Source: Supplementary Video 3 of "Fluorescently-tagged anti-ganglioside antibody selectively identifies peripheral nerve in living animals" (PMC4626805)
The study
The authors inject mice once, intraperitoneally, with a fluorescently tagged monoclonal antibody against gangliosides (GT1b-2b; gangliosides are sialic acid-bearing glycolipids abundant on nerve cell membranes), and test whether it can be used to image peripheral and visceral nerves in living animals during surgical exposure.

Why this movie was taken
It is one of three live videos of abdominal and pelvic organs (the others show stomach and small intestine). It shows the surgically exposed urinary bladder of an isoflurane-anesthetized, breathing adult mouse on day 6 after injection, through a fluorescence macroscope at 7X. Red is the antibody's dye, DyLight 550 (GT1b-2b-550); there is no second marker. The mouse is probably wild-type C57BL/6 and the dose probably 500 µg (3 nmol), but neither is stated for this video. Single panel; no clock or scale bar is printed, and the frame interval is not given.

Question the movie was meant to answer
During live imaging, how is the antibody signal distributed between the bladder and neighboring tissue, what detail can be made out at this magnification, and how does movement of the living animal affect the view?

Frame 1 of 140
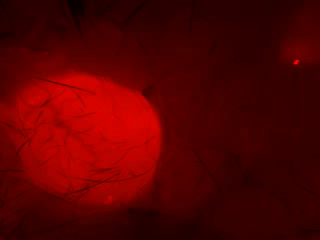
The urinary bladder is a muscular, urine-storing sac. Beneath its serosa lies the detrusor smooth muscle, threaded by fine autonomic and sensory axons that arrive mainly through the pelvic ganglia and branch within the wall. In mice, parasympathetic fibres drive the detrusor to contract, sympathetic fibres favour storage, and sensory fibres report stretch. Axon membranes are rich in gangliosides such as GT1b, so an antibody given intraperitoneally six days ago has had time to spread, bind nerve membranes, probably be partly internalized, and clear from unbound compartments. The experiment asks whether that label marks visceral innervation in a living, breathing animal.

At the start, the bladder is rounded, so it probably holds urine, and its wall gives far more GT1b-2b-550 signal than the surrounding tissue. The signal is diffuse, with no distinct bright nerve trunks, as would be expected if a dense plexus of fine axons blurs together at 7X. However, antibody in non-neural wall cells, dye fragments in urine, or autofluorescence could also contribute, and this view has no unlabelled control. The darker branching lines within the glow are probably blood vessels, whose haemoglobin absorbs light, rather than nerves; the straighter, sharper ones are probably stray hairs. One frame cannot yet show movement.

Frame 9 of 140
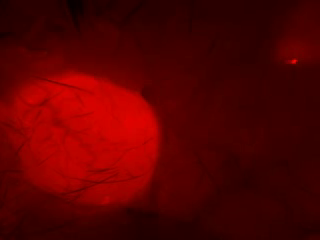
The bladder is being carried passively, probably as a breath begins and the diaphragm pushes on the abdominal contents. After holding nearly still, it shifts a short way toward the side away from the dark, weakly labelled tissue. The dark notch at its margin becomes partly covered, and the small bright spot in distant tissue moves the same way. Some tissue and hairs beyond the bladder barely move, so this is tissue displacement rather than movement of the whole field. A detrusor contraction is less likely, because the bladder keeps its rounded outline and does not clearly shrink, although a small local contraction cannot be excluded.

GT1b-2b-550 signal stays concentrated in the bladder with no clear change in brightness, as expected for label already in place six days after injection. The finer dark branches soften as the bladder moves, probably through motion blur or a slight loss of focus. Still no separate labelled nerve can be followed.

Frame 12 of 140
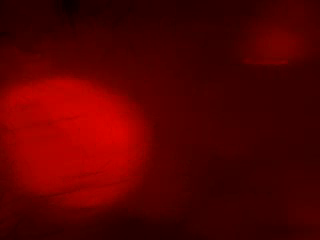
The mouse probably takes the fast part of a breath here, and the diaphragm's push carries the bladder abruptly toward the side away from the weakly labelled tissue. The bladder first holds still, then jumps within a single frame step. Under isoflurane, mice often breathe in brief, sharp inspirations separated by long pauses, which fits this rhythm, although repeated video frames could exaggerate the pause. The small bright spot in distant tissue smears into a streak along the same axis, while the dark tuft beyond the bladder shifts far less, so tissues are displaced unequally. The bladder stays broadly rounded without clear shrinkage, so a detrusor contraction remains less likely, though the blurred margin prevents a reliable size estimate.

The finer vessel-like branches vanish, while dark lines lying along the motion partly survive, pointing to motion blur more than defocus. GT1b-2b-550 signal still marks the bladder strongly, so breathing costs fine detail but not recognition of the organ.

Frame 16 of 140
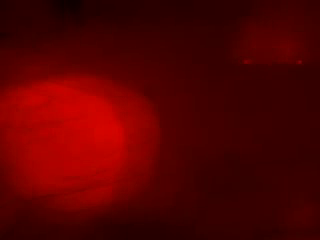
The bladder is swinging between two positions, as expected if each breath pushes it aside and tissue recoil brings it back. It appears twice in this single image: a brighter region where the two positions overlap, and a dimmer crescent covered in only one of them. The distant bright spot has likewise split into two points near the ends of its earlier streak. Tissue therefore probably lingered at each extreme and crossed quickly between them, although video-frame blending could also make a double image. The crescent is not a newly labelled wall layer, and the similar rounded margins give no sign of detrusor contraction. The spot's two images lie farther apart than the bladder's margins, so tissues again move unequally.

Before this, the motion streak persisted unchanged, which points to repeated video frames; the earlier still periods therefore cannot be used as evidence for breathing pauses. GT1b-2b-550 signal remains concentrated in the bladder, but overlap and blur hide its vessel-like detail, and no nerve can be traced.

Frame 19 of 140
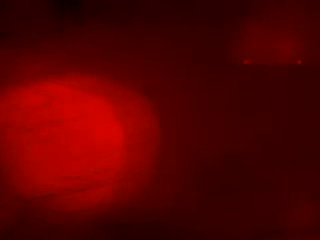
The bladder shows no new movement over this interval. Both of its superimposed margins, and the paired images of the distant bright spot, stay where they were. A living bladder cannot rest in two places at once, so this is almost certainly one captured exposure repeated in the video rather than a pause at the end of a breath. The double image still fits an exposure long enough to include both ends of a quick, probably respiratory, swing, but its persistence says nothing about how long the mouse waited between breaths.

GT1b-2b-550 signal remains much stronger in the bladder than in neighbouring tissue, with no real gain or loss of label and no sign of detrusor contraction. The dark line crossing the lower bladder softens slightly without moving, too small a change to read as altered blood flow or wall tension. No individual labelled nerve can be resolved.

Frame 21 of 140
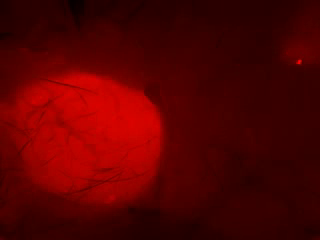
The bladder has come back to one end of its swing, as expected when an inspiration ends, the diaphragm relaxes and the displaced pelvic tissue recoils. The change happens in a single frame step. Its single margin now lies where the outer edge of the dim crescent was, beside the weakly labelled tissue, and the dark notch is visible again. The distant bright spot keeps only the matching one of its two images. This supports the earlier reading that the crescent was the bladder itself, imaged for part of an exposure. A rounded outline after the displacement argues for passive carriage over sustained detrusor emptying.

With the tissue briefly still, branching dark lines, probably vessels, and straighter, hair-like ones sharpen across the wall. The former crescent area regains full GT1b-2b-550 signal because bladder wall fills it throughout the exposure; no new antibody need have bound. Even in this sharp view the label is diffuse, so motion blur alone does not explain why individual nerves cannot be traced.

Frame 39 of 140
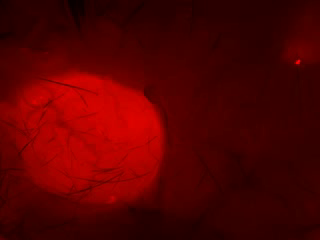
The bladder is resting between displacements, probably in the quiet end-expiratory phase when the diaphragm is relaxed and nothing pushes on the pelvic organs. Its rounded outline and the dark notch beside it hold almost the same position. The distant bright spot creeps only slightly, in the direction of the earlier displacement, far less than in the swing. That creep suggests these are not all copies of one exposure, so this stillness is better evidence for a real pause than the earlier still periods, though its duration is unknown. The stable outline shows no sign of bladder emptying.

Finer vessel-like branches and thin hair-like lines become clearer across the wall, and another dark line emerges along the margin facing the weakly labelled tissue; video compression recovering detail after motion probably contributes. GT1b-2b-550 signal stays steady and concentrated in the bladder. Because the emerging lines are dark against it, the gain in detail still does not reveal individual labelled nerves.

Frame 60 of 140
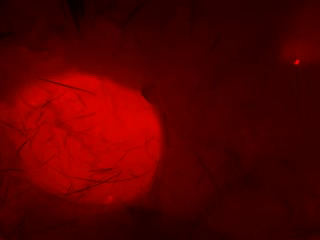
The bladder is drifting slightly, with no sharp swing visible. It ends a little farther from the weakly labelled tissue, the direction of the earlier breath-driven displacement, after small back-and-forth steps barely above jitter; the whole drift is under a tenth of the earlier swing. Weak pressure changes from breathing, or slow settling of the exposed viscera, probably carry it; with no clock, the two cannot be separated. Branching marks and straight hairs shift with the wall, suggesting that the hairs rest on the bladder's surface, while the distant bright spot moves less. The outline stays rounded, so the detrusor shows no emptying contraction, though a slight change in tone could go unseen.

GT1b-2b-550 signal remains strong and diffuse, and the wall's vessel-like branches stay recognizable, so small motion costs little detail at 7X. The dark line beside the margin is fainter than at frame 39 but still traceable; compression alters its contrast, so the fading does not tell whether it is a vessel, a fold or a shadow. Individual nerves remain unresolved despite this calmer view.

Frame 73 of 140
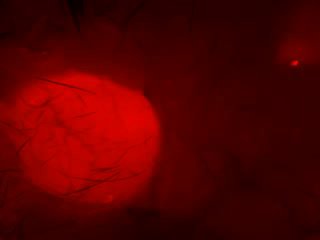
The bladder and its neighbours are creeping farther from the weakly labelled tissue, probably as a new inspiration begins to push on the pelvic organs. The creep is uneven. By frame 64 the wall and the hairs on it have shifted a short way together. In the next new view, by frame 69, they hold or slip back slightly, while the dark notch becomes nearly covered and the distant bright spot moves on and elongates. The picture then stays in place. This resembles the start of the earlier displacement, so it probably repeats, although slow settling of the viscera could also contribute.

Because the margin and notch move on while the rest of the wall does not, the wall may be deforming gently under the push. The mismatch is very small and compression can distort it, so a small local detrusor contraction is neither shown nor excluded; the outline stays rounded, without clear emptying.

GT1b-2b-550 signal remains concentrated and diffuse across the bladder. The fine vessel-like branches stay recognisable, softening only slightly with the renewed motion, and no individual labelled nerve emerges.

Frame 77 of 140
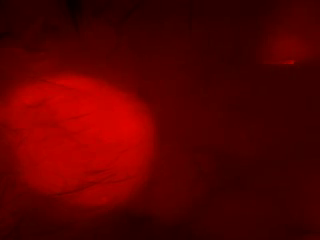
The mouse is probably drawing another fast breath, and the diaphragm's push carries the bladder away from the weakly labelled tissue. The creep seen by frame 73 becomes an abrupt displacement in one frame step, along much the same axis as the first swing, so a recurring, breath-driven push now explains it better than slow settling.

The distant bright spot smears into a streak that is brightest at its resting end, suggesting that the tissue spent most of the exposure near rest before moving quickly. The streak is much longer than the bladder's apparent shift, while the dark tuft hardly moves, so the viscera again shift unequally. The picture then stays essentially unchanged, probably one repeated exposure rather than held inspiration.

The bladder remains rounded, with no clear detrusor emptying. GT1b-2b-550 signal still distinguishes it from its neighbours; its blurred margin and lost vessel-like branches reflect motion, not loss of label, and no nerve can be followed.

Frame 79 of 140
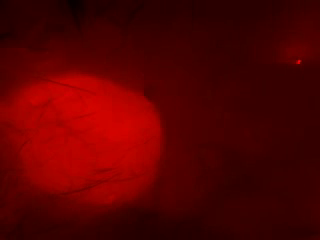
The bladder has largely returned toward the weakly labelled tissue, probably because the inspiration ended, the diaphragm relaxed and the displaced pelvic tissue recoiled. It holds the displaced position, then comes back in a single frame step. Its margin moves outward, the dark notch reopens, and the distant streak collapses to a compact spot. This completes a second out-and-back cycle along the same axis, strengthening the case for breathing over settling, although the breathing rate remains unknown. The spot now sits slightly beyond the streak's bright end, so that end marked tissue near rest rather than fully at rest.

The return is not yet clean. A soft shoulder remains inside the bladder's margin and a faint tail trails from the distant spot, so this exposure probably caught the last of the recoil as well as the tissue near rest. The vessel-like branches are still nearly as blurred as before, and the hairs across the lower wall firm up only slightly. Unlike the first swing, no full second image of the displaced bladder appears, so this push was probably briefer, shallower or both. The outline stays rounded, which fits passive carriage better than detrusor contraction and relaxation. GT1b-2b-550 signal remains concentrated but diffuse in the bladder, still without a traceable nerve.

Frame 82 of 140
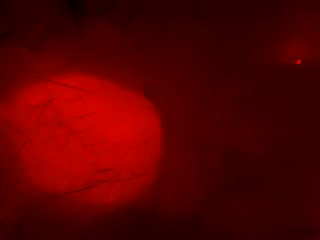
The bladder shows no new movement near the resting end of its swing. Its margin, the dark notch and the distant bright spot hold their positions, and the outline stays rounded, so there is no sign of detrusor emptying or of further recoil. With the softened margin and blurred branches also unchanged, this is almost certainly the same exposure repeated, so the stillness cannot be used to time an expiratory pause or to show that the tissue has settled.

The vessel-like branches gain no real contrast, and the hair-like lines across the lower wall look the same apart from slight smoothing by compression. Their persistent blur fits motion recorded within that exposure, probably the end of the recoil, and says nothing about blood filling. GT1b-2b-550 signal remains steady, diffuse and strongest in the bladder, with no individually resolved nerve.

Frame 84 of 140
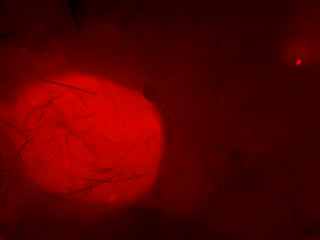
The bladder settles into its resting position and its wall shows fine detail again, probably because the recoil from the breath has now finished. In one frame step the wall edges a little farther toward the weakly labelled tissue, the blurred margin tightens, and the dark notch becomes distinct, while the distant bright spot hardly moves. Detail returns together across the wall and neighbouring tissue as a new exposure replaces the smeared one. That fits tissue now moving too little to blur, rather than vessels filling together. The rounded outline gives no sign of detrusor emptying.

A fine, bent, branching line now runs toward the margin facing the weakly labelled tissue, and other branches reappear on the opposite side. Their winding, forking course fits blood vessels in or over the wall, absorbing light from the label beneath; the straighter, crossing lines remain more hair-like.

GT1b-2b-550 signal stays diffuse and concentrated in the bladder. Its overall level is unchanged, and the crisper rim follows from the loss of blur, so nothing here shows new antibody binding. Still no bright nerve is resolved.

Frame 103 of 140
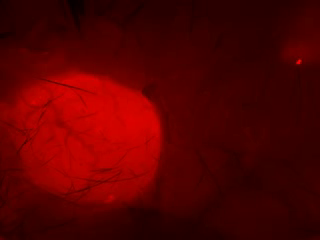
The bladder rests in its relaxed position, with only small back-and-forth shifts. It first eases slightly farther toward the weakly labelled tissue, as it did after the first breath, then drifts back. The distant bright spot wanders without matching it, so there is no full breath-driven swing. Because these shifts separate several exposures, at least part of the stillness is a real pause between breaths. The rounded outline shows no detrusor emptying.

During this quiet spell, the blood supply of the wall probably becomes easier to recognise. A winding dark line regains contrast in the upper wall, where it was visible before the second breath, while finer branches fan out from a dark junction farther from the weakly labelled tissue. Their tapering, forking form fits vessels better than the straight crossing hairs. Much of the gain comes as compression detail is refreshed without movement, so they need not have filled with blood.

The dark line beside the margin is also distinct again. Its return in much the same place suggests a lasting structure or fold, though not which. GT1b-2b-550 signal remains diffuse and strongest in the bladder, so even this sharper view resolves probable vessels by absorption, but no labelled nerve.

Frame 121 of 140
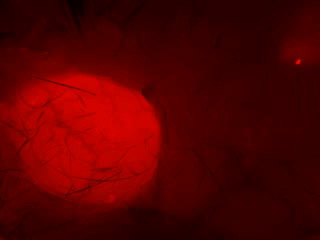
The bladder stays in its resting position, with no full breath-driven swing. Its margin and the distant bright spot end only slightly farther from their starting positions, in the direction of the earlier displacements. That net shift is about the size of the jitter between frames, so it is not clear evidence of a new inspiration or of settling viscera. The rounded outline and steady size show no detrusor emptying, which fits a bladder still storing urine, although changes in tone or internal pressure would not be visible.

The forked dark network on the side away from the weakly labelled tissue keeps the same course through these small shifts. This supports real structure in or on the wall, probably vessels, while the fainter winding line in the upper wall softens again and remains less certain. The blocky texture by the end points to compression rather than altered blood flow. GT1b-2b-550 signal remains strong and diffuse in the bladder, so stillness alone does not resolve labelled nerves at 7X.

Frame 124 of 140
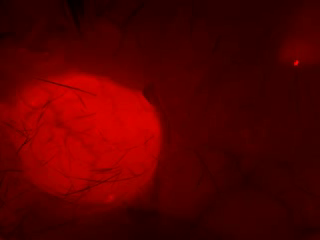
The bladder stays at rest, while distant tissue shifts slightly without it. The bright spot moves once, roughly toward the bladder as in earlier displacements, then holds, whereas the bladder's wall and surface hairs barely move. Weak respiratory pressure or local settling of the viscera could produce this unequal shift, and the mouse may be approaching another breath, but one small step is not yet an inspiration. The bladder keeps its rounded outline, with no sign of detrusor emptying.

The blocky texture clears in the same step as the spot moves because a new exposure arrives, so the shift is a real change of position between two exposures, though its exact moment is unknown. The dark notch then looks broader and the line beside the margin more diffuse without matching wall movement, so neither is good evidence of tissue opening or altered blood flow. The forked, probably vascular network keeps its course. GT1b-2b-550 signal remains strong and diffuse in the bladder, and clearing the blocks still reveals no labelled nerve.

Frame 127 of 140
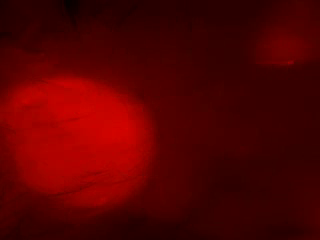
The mouse is probably taking a third breath, and the diaphragm's push again carries the bladder away from the weakly labelled tissue. The bladder first stays still, then moves in one frame step along the same axis as before, and the dark notch at its margin disappears into the blur. This recurrence strengthens the case for breathing over random settling or isolated detrusor contractions. The abrupt displacements begin 62 and then 53 frames apart. Each exposure is repeated for four or five frames, so the breaths lie about 13 and 11 exposures apart, and the first two each disturbed only two exposures. That rhythm, a short push and a long rest, fits an anesthetized mouse breathing slowly, but the missing clock still prevents a breathing rate.

The distant bright spot becomes a long streak, brightest near its resting end, so that tissue probably lingered there before moving quickly. Its travel again exceeds the bladder's apparent shift. The bladder remains broadly rounded, without clear emptying.

The forked vessel-like network vanishes while lines lying along the motion partly survive, as directional blur predicts. GT1b-2b-550 signal still marks the bladder; its slight softening reflects smearing rather than label loss, and no nerve is traceable.

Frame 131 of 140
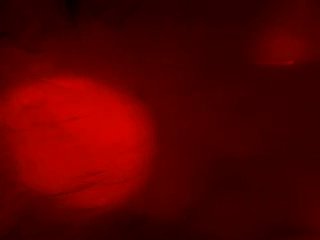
The bladder shows no further movement in its third, probably breath-driven, displacement. Its blurred margin holds its place, and the distant tissue's streak keeps the same length and the same brighter resting end. Tissue held still at the end of an inspiration should give a compact spot, so the persistent streak again points to one exposure being repeated. How long the diaphragm kept pushing therefore cannot be read, and recoil has not yet appeared. The rounded outline still gives no sign of detrusor emptying.

The lines across the lower wall become smoother as compression blocks fade, without changing course, so neither blood filling nor a change in wall tension is needed to explain it. The forked, probably vascular network stays lost even after this clean-up, which strengthens the view that tissue motion during the exposure erased it rather than compression alone. GT1b-2b-550 signal remains diffuse and strongest in the bladder, with no traceable nerve.

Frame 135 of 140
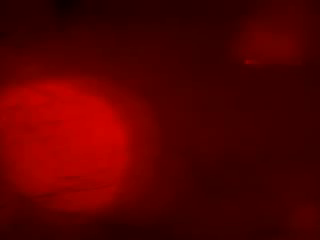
The third breath now carries the bladder to the far end of its swing, probably because the diaphragm is at or near its peak push on the pelvic organs. In one frame step the bladder moves farther from the weakly labelled tissue, leaving a dim crescent over the space it filled for only part of the exposure. The distant bright spot is now brightest at its displaced end, with a faint tail toward rest, so that tissue spent most of this exposure displaced. The tail could come from outward travel, early recoil or both. The image then stays unchanged, probably one repeated exposure, so inspiration cannot be timed.

This displaced end lies almost where it did in the first swing, with the bladder carried about a quarter of its visible width and the distant spot farther still. A push that returns tissue to the same limit fits a regular breath of similar depth. As in that swing, the dark tuft also shifts modestly and weakly glowing tissue enters beyond the bladder, so the viscera move together but unequally. The bladder's visible margin stays rounded without clear emptying, though its far side leaves view. GT1b-2b-550 signal remains concentrated there; the crescent is not label loss, and no nerve is traceable.

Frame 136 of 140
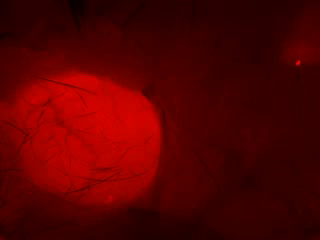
The bladder has recoiled to its resting position, probably because the third inspiration ended, the diaphragm relaxed and the stretched pelvic tissues pulled it back. The return takes one frame step: the margin lies again beside the weakly labelled tissue, the former crescent is filled by bladder wall, and the distant bright spot is compact near the resting end of its streak. The dark tuft also moves back, though less far, and the weakly glowing tissue that had entered beyond the bladder leaves again. That reversal supports a shared, unequal push on the viscera. With its far side back in view, the bladder keeps its rounded form and shows no obvious emptying after three displacements.

The forked, probably vascular network reappears in the same step, on its earlier course, confirming that motion had hidden it without disrupting it. GT1b-2b-550 signal regains its full extent and sharp margin, but stays diffuse, with no traceable labelled nerve.

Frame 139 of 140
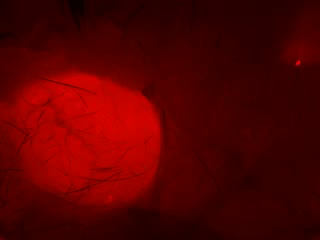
The bladder stays at its resting position after the third, probably breath-driven, swing. Its margin, the dark notch and the distant bright spot all hold the places they reached at frame 136, close to where they lay before the breath. So little changes that these are probably copies of one exposure, so they cannot show whether the tissue overshot or is still settling, or time a pause between breaths. The rounded outline shows no detrusor emptying.

The forked, probably vascular network keeps its course, and the slight smoothing of blocks around it reflects compression rather than blood flow. GT1b-2b-550 signal remains steady, diffuse and far stronger in the bladder than in most neighbouring tissue. Across three swings, movement has repeatedly cost fine detail but not recognition of the organ. Because the still views also lack a traceable bright nerve, the movie shows strong bladder-associated signal without establishing how much of it lies in axons; that would need higher magnification, a nerve marker and an unlabelled control.

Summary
The bladder stores urine within a detrusor muscle wall supplied by a rich network of sensory and autonomic axons (PMC4555086), whose membranes carry gangliosides that GT1b-2b-550 can bind. Six days after injection, the bladder is rounded and carries strong, diffuse signal from the first frame to the last, with no clear gain or loss of label.

What changes is its position. Three times it is pushed away from the weakly labelled tissue and then recoils: frames 12–20, 74–83 and 127–135. The first and third swings carry it about a quarter of its visible width to nearly the same limit; the second looks briefer or shallower. The shared axis, abrupt steps and near-complete returns fit inspiration, with the diaphragm pushing on the viscera and relaxed tissues springing back, although breathing was not recorded independently. Each exposure is repeated for four or five frames. Counted in exposures, the swings begin about 13 and 11 apart and each disturbs two, so the tissue rests for most of each cycle. Before each swing the tissue creeps slightly in the direction it will be pushed. Its rounded outline returns each time, so there is no visible emptying, although a change in detrusor tone could go unseen. The missing clock prevents a breathing rate from being measured.

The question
The movie answers partly. The distribution is clear at organ scale: GT1b-2b-550 signal is far stronger in the bladder than in most neighbouring tissue, in still views (frames 1, 124, 139) and during motion. The detail is limited. Dark, forking, probable vessels and straight hairs show against the glow, but no bright nerve can be traced, even in the sharpest views (frames 1, 84, 103, 124). Movement shifts the organ, blurs its margin, doubles it (frames 16, 19) and erases fine branches (frames 12, 77, 127–135); detail returns once the tissue settles (frames 21, 84, 136). The blur at frames 79–83 is probably the end of a recoil caught within one exposure. Compression also changes fine contrast. Without controls, nerve-specific labelling is not established here.

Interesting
First, the label fills the bladder rather than outlining nerve trunks. In the same study's stomach and small-intestine movies, at 20X, the same antibody shows bright, net-like nerve networks, so a dense axon plexus blurred at 7X could explain this. Those are other organs, though, and urothelial or muscle binding, dye fragments in urine, or autofluorescence could contribute. I am confident of the pattern and unsure of the source. A 20X view of this bladder, emptying and rinsing it, an isotype-matched dye-labelled antibody, and sections co-stained for a nerve marker would separate these.

Second, the forked network keeps its course through swings and stays dark (frames 1, 124, 139). It is probably vessels absorbing light, with little free antibody left in blood to brighten them. In wild-type mice, an anti-GD1b antibody given intraperitoneally was greatly reduced in blood within a day, partly through uptake by nerve terminals (PMC4892750), but this antibody may differ. I am moderately sure they are vessels, less so about clearance. A spectrally distinct blood tracer and plasma fluorescence measurements would test both.

Third, distant tissue moves farther than the bladder, while the dark tuft moves less (frames 16, 77, 127, 135). Breathing is known to move abdominal organs in anesthetized mice (PMC3313950). Tissue tethering or distance from the diaphragm could explain the inequality; unequal motion is clear, its cause a guess. Respiratory-gated imaging, with bladder pressure recorded, would test it and detect hidden detrusor activity.

